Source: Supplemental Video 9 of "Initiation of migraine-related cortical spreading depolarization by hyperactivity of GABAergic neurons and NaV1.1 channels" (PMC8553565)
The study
The authors use acute mouse brain slices, in vivo recordings, cell lines and a computational model to test what GABAergic neuron activity and the sodium channel NaV1.1 do in cortical spreading depolarization/depression (CSD), a slowly propagating wave linked to migraine aura.

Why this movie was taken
It accompanies double juxtacellular-loose patch recordings from one GABAergic and one pyramidal neuron in neocortex, made during patterned 470 nm illumination of a restricted area. Slices are from mice (VGAT-ChR2 line, 4 to 6 weeks old) expressing channelrhodopsin-2 in GABAergic neurons. The single greyscale panel is intrinsic optical imaging of the raw slice: no dye, brightness reports changes in light transmission through the tissue. The blue stimulation light has been filtered out. The two recording pipettes are glass electrodes; which one holds which cell is not stated. Rate given as 5 images/s; no clock or scale bar visible in the frames supplied.

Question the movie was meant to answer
Does the optical signal of the tissue change around the recorded neurons during the stimulation, and if so where, when and how does any change spread?

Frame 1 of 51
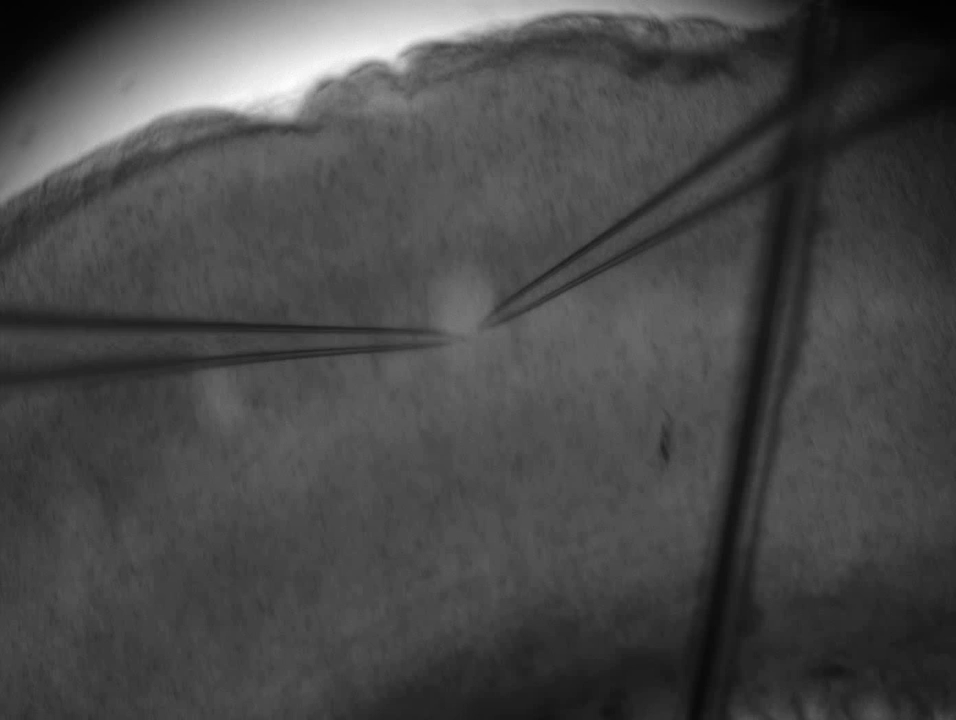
This is a living slice of mouse neocortex, in which pyramidal neurons, GABAergic interneurons and astrocytes share a narrow extracellular space. The pial edge borders the bath, the grey matter lies beneath it, and the darker band at the deep edge is probably myelinated white matter, which scatters more light. Two glass pipettes converge within the upper to middle grey matter, their tips close together, so the paired GABAergic and pyramidal neurons sit in nearly the same local environment.

Interneuron firing normally releases GABA and restrains pyramidal cells, while the Na+/K+ pump and astrocytes clear the K+ that spikes release. Here light opens channelrhodopsin-2 in GABAergic neurons and drives their spiking. The experiment asks whether this stays inhibitory or loads the tissue with enough K+ to ignite CSD, a near-complete depolarization in which ions and water enter cells. In other slice work, the resulting swelling and dendritic distortion change light transmission, making the wave visible without dye.

No advancing front crosses the cortex now, and the grey matter has only mild, laminar unevenness. A faint paler patch surrounds the tips; it could be an early local response, pre-existing tissue variation or residual illumination, and one frame cannot separate these.

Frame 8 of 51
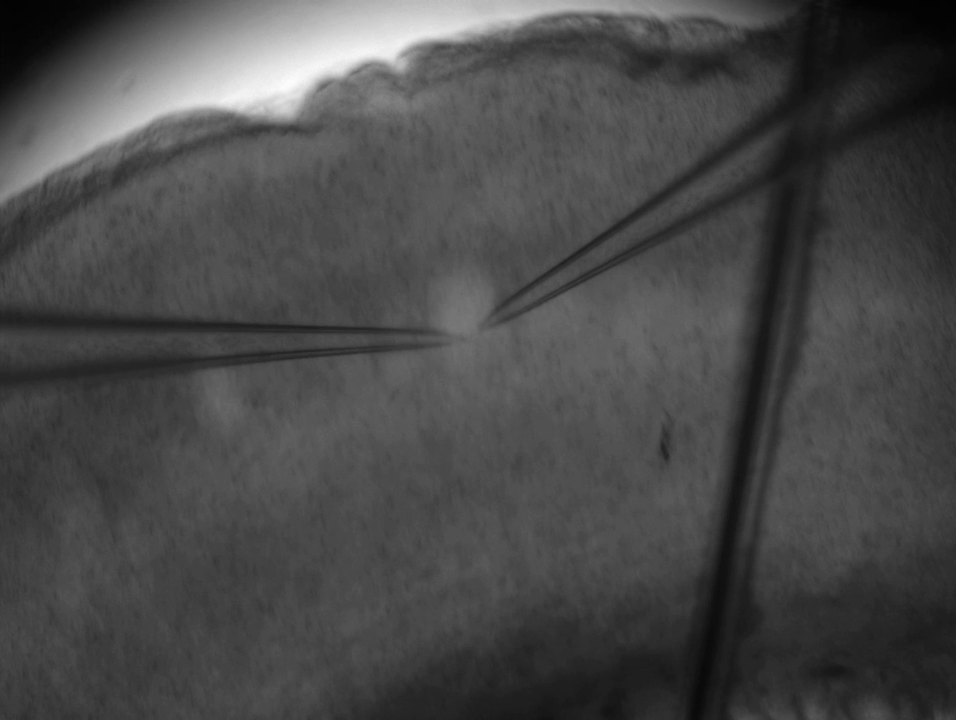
The cortex is probably just starting to depolarize at the recording site. After six steady frames, tissue at the electrode tips becomes slightly paler in frame 7, and by frame 8 the rise is strongest at the pial edge of the pale patch, at a few percent of resting brightness. Nothing has yet spread into the surrounding grey matter, which keeps its earlier texture.

The patch itself was there from the start, so only this added rise counts as a response. It fits a local stage in which driven interneurons release K+ faster than pumps and astrocytes clear it, and the first cells begin to swell, letting more light through. In matching paired recordings, GABAergic neurons fire from light onset, while pyramidal neurons join only a few seconds before CSD, and both then enter depolarization block (PMC8345895). Whether this pair has reached that point cannot be read from the images. A gradual, off-centre change is harder to explain by the stimulation light, which would be expected to switch on across the whole lit area at once. An edge that moves outward would be much stronger evidence for CSD.

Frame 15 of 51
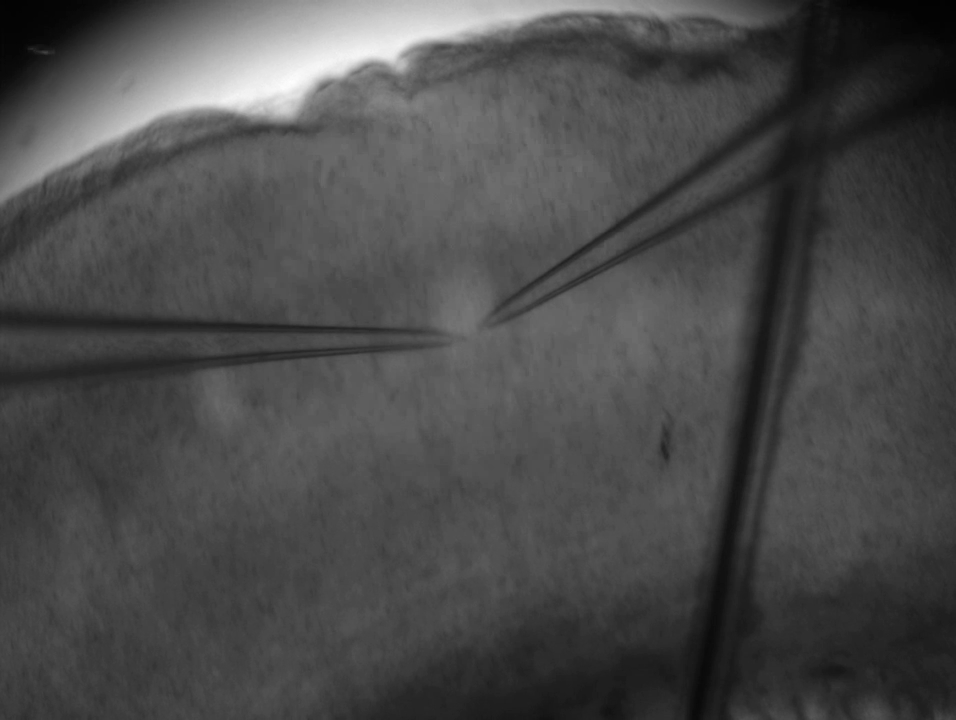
The cortex has ignited a spreading depolarization at the recording site. Tissue first pales on both sides of the tips, by frame 10 the paler zone forms a closed ring around them, and by frame 15 it reaches almost to the pia and also well below the electrodes. Cells at its edge are probably depolarizing together, taking up Na+, Cl- and water, so that swelling raises light transmission. Released K+, perhaps with glutamate, would recruit neighbours and carry the edge outward.

The response is lopsided in strength. Superficial cortex brightens by up to about a fifth of its resting level, while tissue below the tips gains only about 5%, so the deep half of the ring is real but faint. In another form of spreading depolarization in slices, the transmission rise is also largest in layers 2/3 (PMC5736969), so this difference need not mean that deep cells are spared.

The recorded pair lies inside the ring, so the optical front has already passed it. Tissue at the tips has returned to its resting brightness or slightly below, while the pale patch keeps its outline. The pair's own depolarization still cannot be judged from these images.

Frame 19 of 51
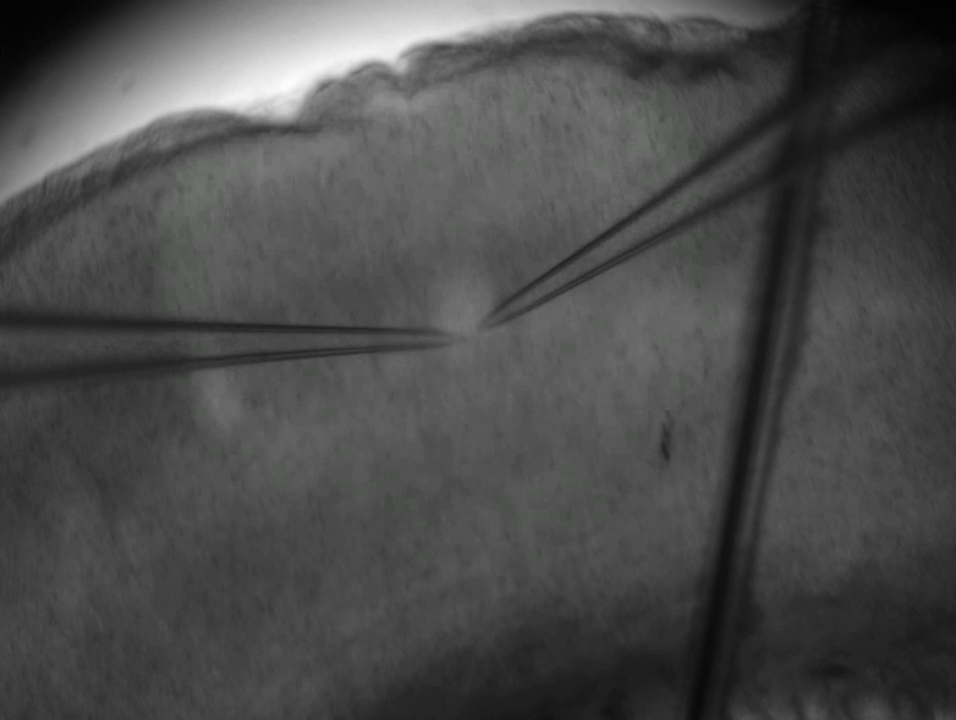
The spreading depolarization is now travelling outward in every direction through the grey matter. Paler tissue advances step by step both ways along the pia, darker tissue on the side of the left electrode lightens, and the opposite edge follows the shaft of the other electrode. A fainter edge also moves down into deep cortex, at less than half the superficial pace. This continued spread rules out a fixed illumination pattern. Cells at each edge are probably being recruited by K+, and perhaps glutamate, diffusing from depolarized neighbours, then swelling as ions and water enter.

Behind the fronts, the first-invaded tissue loses some of its paleness, and a middle-layer band around and beside the tips falls slightly below its resting brightness. In other slice work, a rise in transmission followed by a fall is attributed to swelling and then dendritic beading (PMC5736969), so this dimming need not mean that those cells have repolarized.

The patch at the tips keeps its outline but dims with the tissue around it. The front passed the pair earlier, yet when each recorded cell depolarized remains unresolved.

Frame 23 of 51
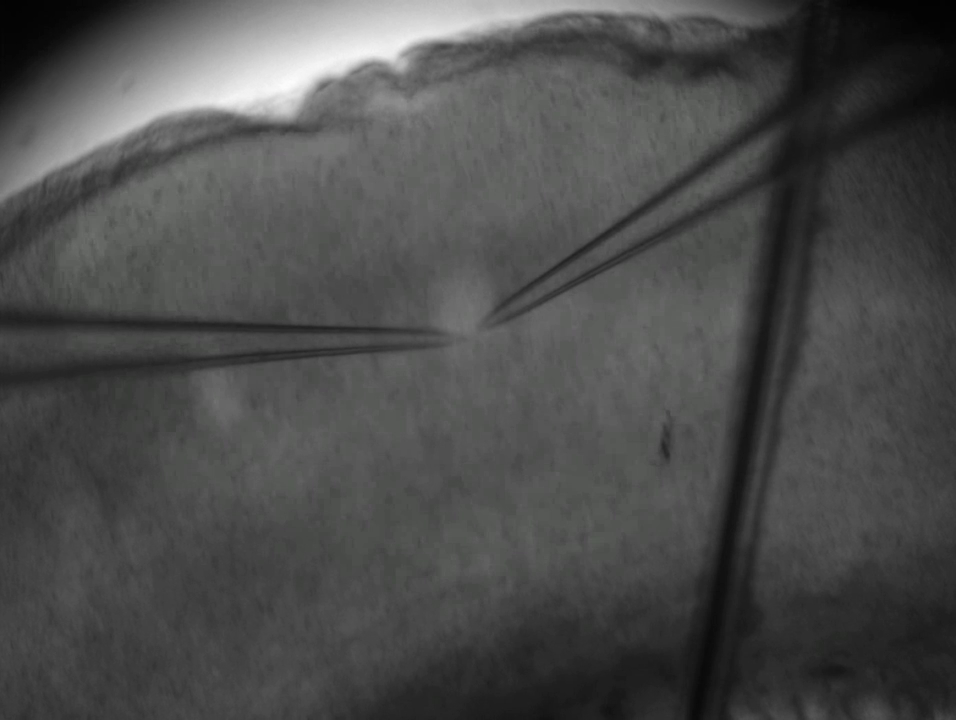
The depolarization keeps regenerating itself as it travels away from the recorded pair. On the side of the left electrode, the paler edge advances by roughly similar steps and now lies near the limit of the imaged cortex under the curving pia. The opposite edge moves at nearly the same pace and has reached the dark strand crossing the slice. Passive K+ spreading from one source should slow and fade with distance, so this steady advance suggests that each newly depolarized group of cells releases enough K+, probably with glutamate, to ignite the next.

The deep front is still moving toward the white matter, less than half as fast as the superficial ones. Slices of the same kind also conduct CSD faster in superficial layers (PMC12136302). Denser synapses or weaker K+ clearance there could explain it.

The cortex just behind each edge dims again, so the brightest tissue is a moving band: swelling probably dominates at the front, with beading or another scatter-raising change following. Fine tissue texture on the two sides also shifts slightly away from the tips, in opposite directions, while the pipettes hold still. That fits tissue expanding as its cells swell.

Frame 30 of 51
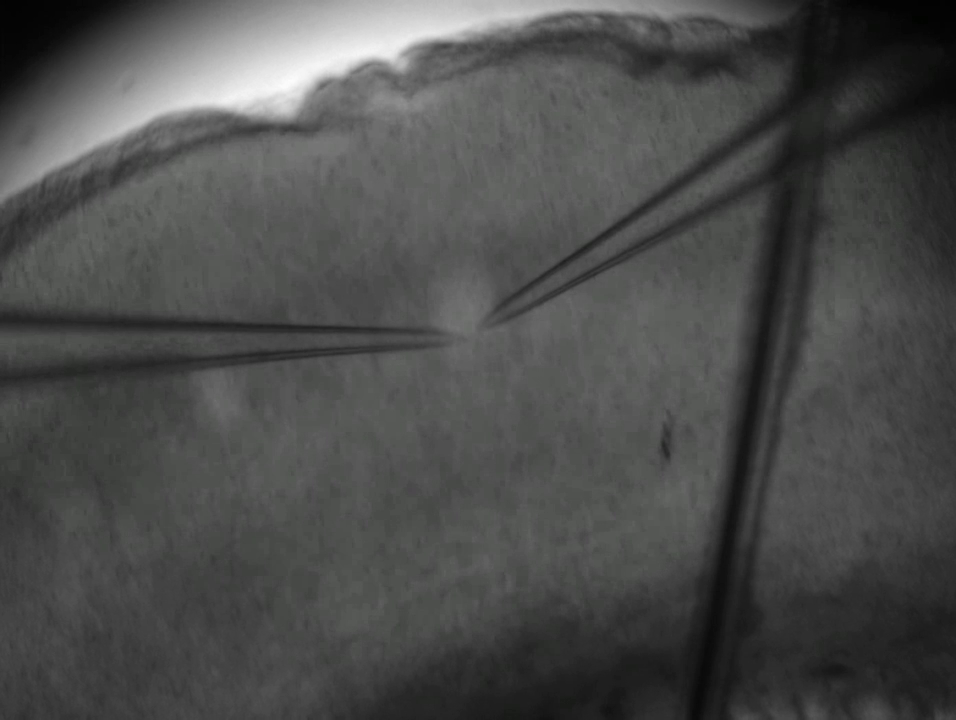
The depolarization has left the imaged cortex on the side of the left electrode in the superficial layers, and elsewhere it is still spreading. The pale band under the curving pia runs off the field at nearly full strength, so exit is much more likely than failure. On the other side the front passes the dark strand and emerges beyond it in superficial cortex. Below the tips, the faint deep front comes close to the white matter, so the wave spans almost the whole depth of the grey matter there.

Cells behind the fronts are probably still swollen and only partly repolarized. Superficial tissue is duller than at its peak yet clearly paler than at rest, while the middle-layer band around the tips has sunk further below its resting brightness and lengthened along the layer. Na+/K+ pumps would be working to restore the gradients, at high ATP cost, while astrocytes take up K+ and glutamate. In other slice work, CSD silences neurons well beyond passage of the front, so dimming is more likely dendritic beading or another rise in scatter than full recovery.

No second front arises near the tips, which fits a refractory period but does not prove one.

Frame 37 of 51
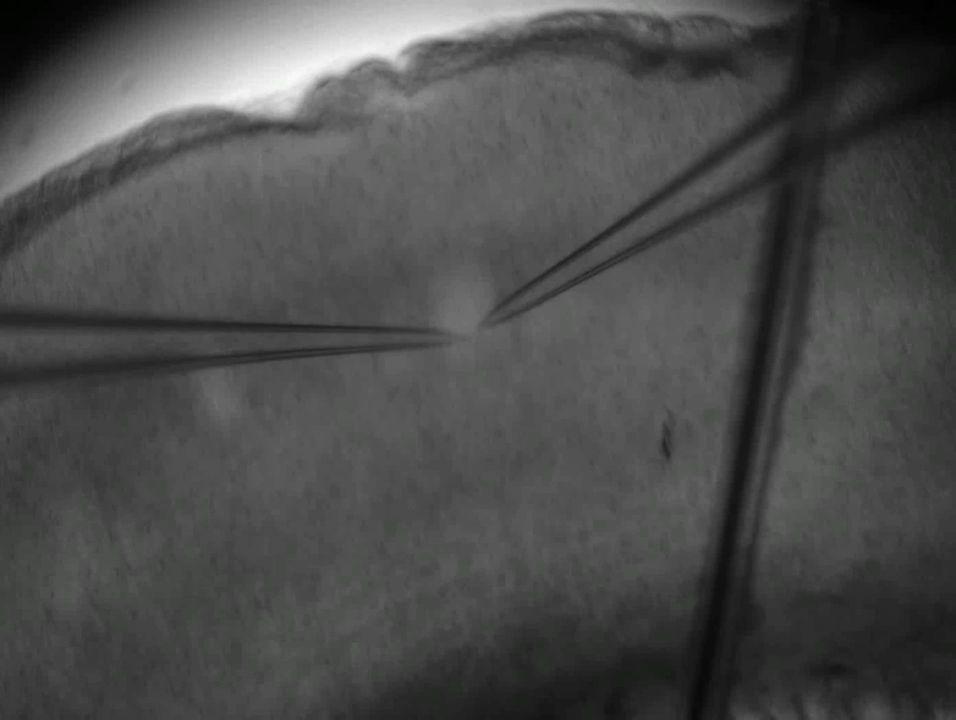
Both remaining arms of the depolarization are moving into cortex not yet invaded. Beyond the dark strand, the front that emerged superficially now descends through the middle layers, raising brightness there by about a tenth. On the side of the left electrode, deep cortex well below the pipette pales for the first time, several frames after the superficial front passed above it. Cells in both places are probably swelling as K+ reaches them from depolarized neighbours. The edge moves and leaves dimmer tissue behind it, so fixed laminar unevenness cannot account for it.

The late arrival in deep layers fits slower conduction there, rather than a separate source. Lower excitability or faster K+ clearance could each slow it.

Superficial tissue between the electrodes and the pia stays duller than at its peak but paler than at rest, and no new wave starts at the tips. Clearing K+, restoring ion gradients and reversing dendritic beading usually take minutes in slices, so full recovery would not be expected yet. This quiet does not show that firing has returned, or how the interneuron and pyramidal cell differ, which only the electrodes can tell.

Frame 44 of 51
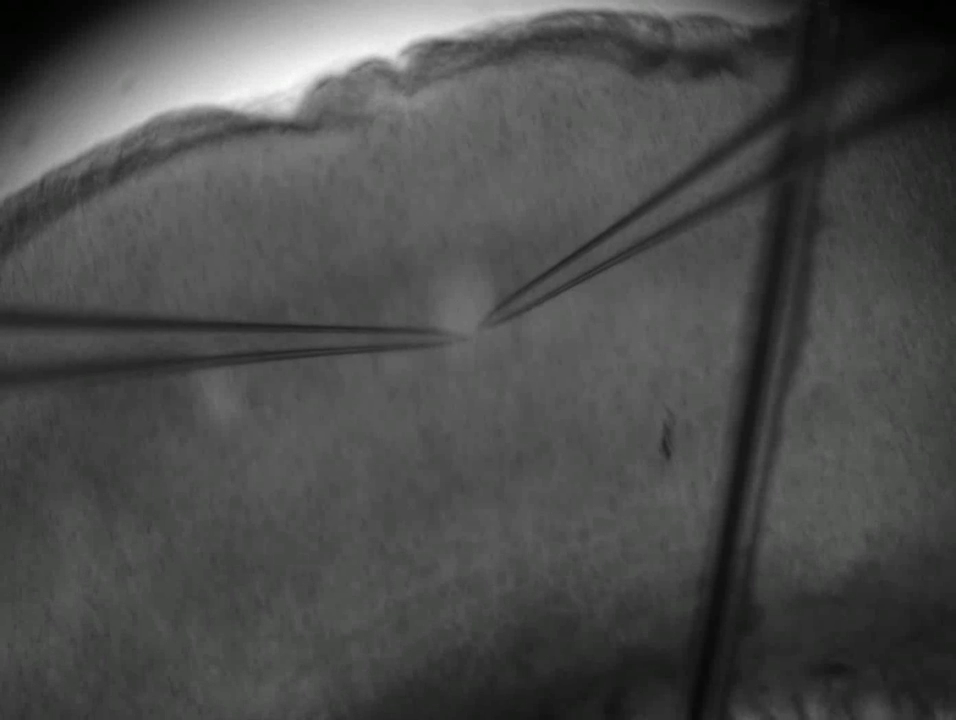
The depolarization continues into deeper cortex on both sides, long after leaving the tissue above the tips. Beyond the dark strand, the paler edge passes from the middle into the deep layers and approaches the white matter boundary, brightening tissue there by more than a tenth while the middle layers it has left dim slightly. On the side of the left electrode, the deep zone widens toward the edge of the field. Deep layers are therefore fully recruited, only later and, under the tips, with a weaker optical change. Lower excitability or faster K+ clearance could explain the lag, but the images cannot separate these.

The dark, myelin-rich band hardly brightens, as expected if the wave needs the dense neuronal membranes and synapses of grey matter. Around the pair, superficial cortex keeps dimming slowly from its peak but stays paler than at rest, and no second wave starts, so the tissue shows no clear optical recovery. The middle-layer band at the tips stays darker than at rest, as expected if beading or another lasting rise in scatter persists there.

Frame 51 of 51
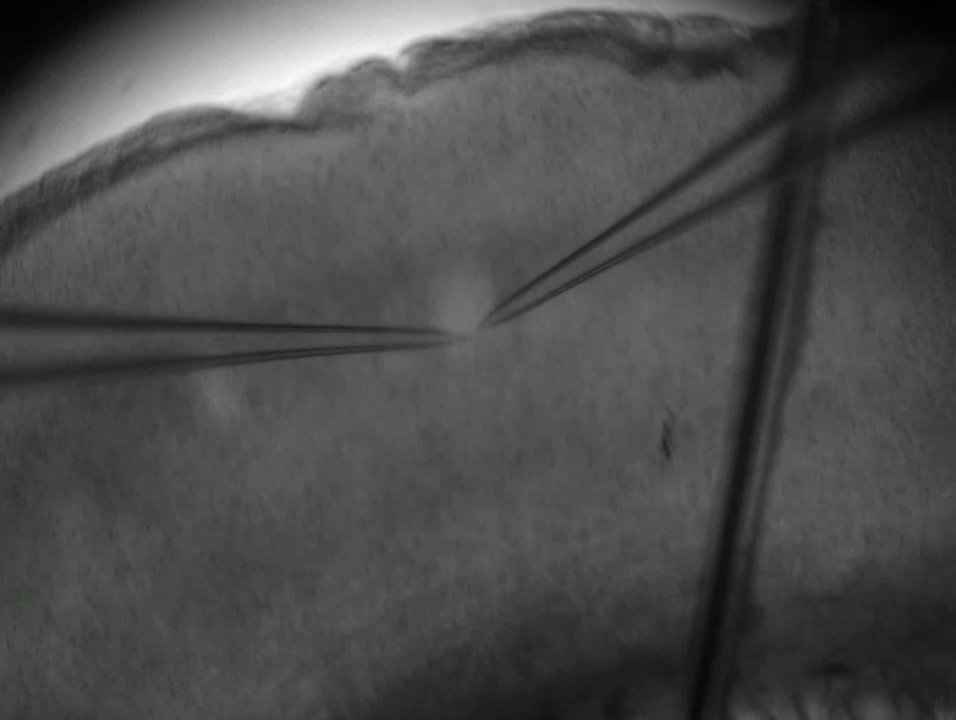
The depolarization finishes invading the imaged grey matter and stops at the white matter. Beyond the dark strand, the last deep strip above the boundary pales, and on the side of the left electrode the deepest visible corner of cortex brightens too. The myelin-rich band changes very little, so the front probably ends where dense neuronal membranes and synapses do.

Superficial cortex above the tips is still dimming slowly from its peak but remains roughly a tenth paler than at rest. The middle-layer band beside the tips remains slightly darker than at rest, and no second wave starts. Cells there are probably still restoring ion gradients and dendritic shape, which in other slices outlasts the front by minutes. Tissue texture on the two sides has moved further apart, by about 1% of the distance between them, and the pial edge has edged outward, so the tissue is probably still swollen.

Overall, the optical response began at the recorded pair and spread in all directions, fastest and brightest in superficial cortex, fitting CSD ignited near driven interneurons. The images alone cannot show that interneuron K+ release triggered it, or which recorded cell depolarized first.

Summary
In this neocortical slice, light makes channelrhodopsin-2-expressing GABAergic neurons fire. Their spiking probably loads the extracellular space with K+, until neurons depolarize together and swell, which raises light transmission. Elapsed time is uncertain: 5 images/s gives 10 s, but companion clips from the study with that label have clocks advancing 1 s per frame, so about 50 s is more likely.

Tissue at the tips begins to pale in frames 7 to 8. By frame 10 a ring surrounds the tips, and by frame 15 it nears the pia and extends below the electrodes. By frames 19 to 23 it spreads both ways along superficial cortex at a steady pace and into deep cortex less than half as fast, while the first-invaded tissue dims. This fits a self-regenerating spreading depolarization, with later dendritic beading a possible cause of dimming.

By frame 30 the superficial front has left the field on the left electrode's side, has passed the dark strand on the other, and nears the white matter below the tips. By frame 51 nearly all visible grey matter has been invaded. No second wave starts, and recovery is not seen.

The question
The movie answers it largely. The optical signal changes first at the recorded pair (frames 7 to 8), becomes a ring around it (frame 10), and spreads in every direction. Superficial cortex brightens by about a fifth at its peak, deep cortex by about 8%, and white matter hardly at all. Superficial tissue then dims but stays about an eighth above rest, whereas the middle-layer band at the tips ends a few percent below it.

Timing relative to the stimulus is unresolved because light onset is not marked. The pale patch at the tips precedes the response and dims with it; its origin is unknown. The images do not prove that interneuron firing caused the wave, or show when either recorded cell depolarized.

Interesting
First, the wave starts at the tips but soon becomes strongest and fastest in superficial layers. Faster superficial spread is known from similar slices (PMC12136302). I am confident of the pattern, not its cause, which could be excitability, K+ clearance or dendritic density. Moving the light spot between layers while measuring K+ would test this.

Second, a middle-layer band around the tips brightens only briefly, then becomes darker than at rest and lengthens along the layer as the wave passes. An early scatter increase from dendritic beading is one explanation; strong interneuron drive is less likely, because the band extends far from the tips along the layer. Confidence in the reversal is good. Two-photon imaging of labelled dendrites in that layer, with voltage recordings, would help.

Third, the tissue seems to expand. Its texture moves outward on both sides by about 1% in total while the pipettes stay put, and dark flecks in superficial cortex, possibly cell bodies, lose contrast as the front passes. Swelling would explain both. Some of the later fleck loss is probably compression, so confidence in the flecks is moderate. Two-photon imaging of labelled neurons and astrocytes, followed through recovery, would test it.

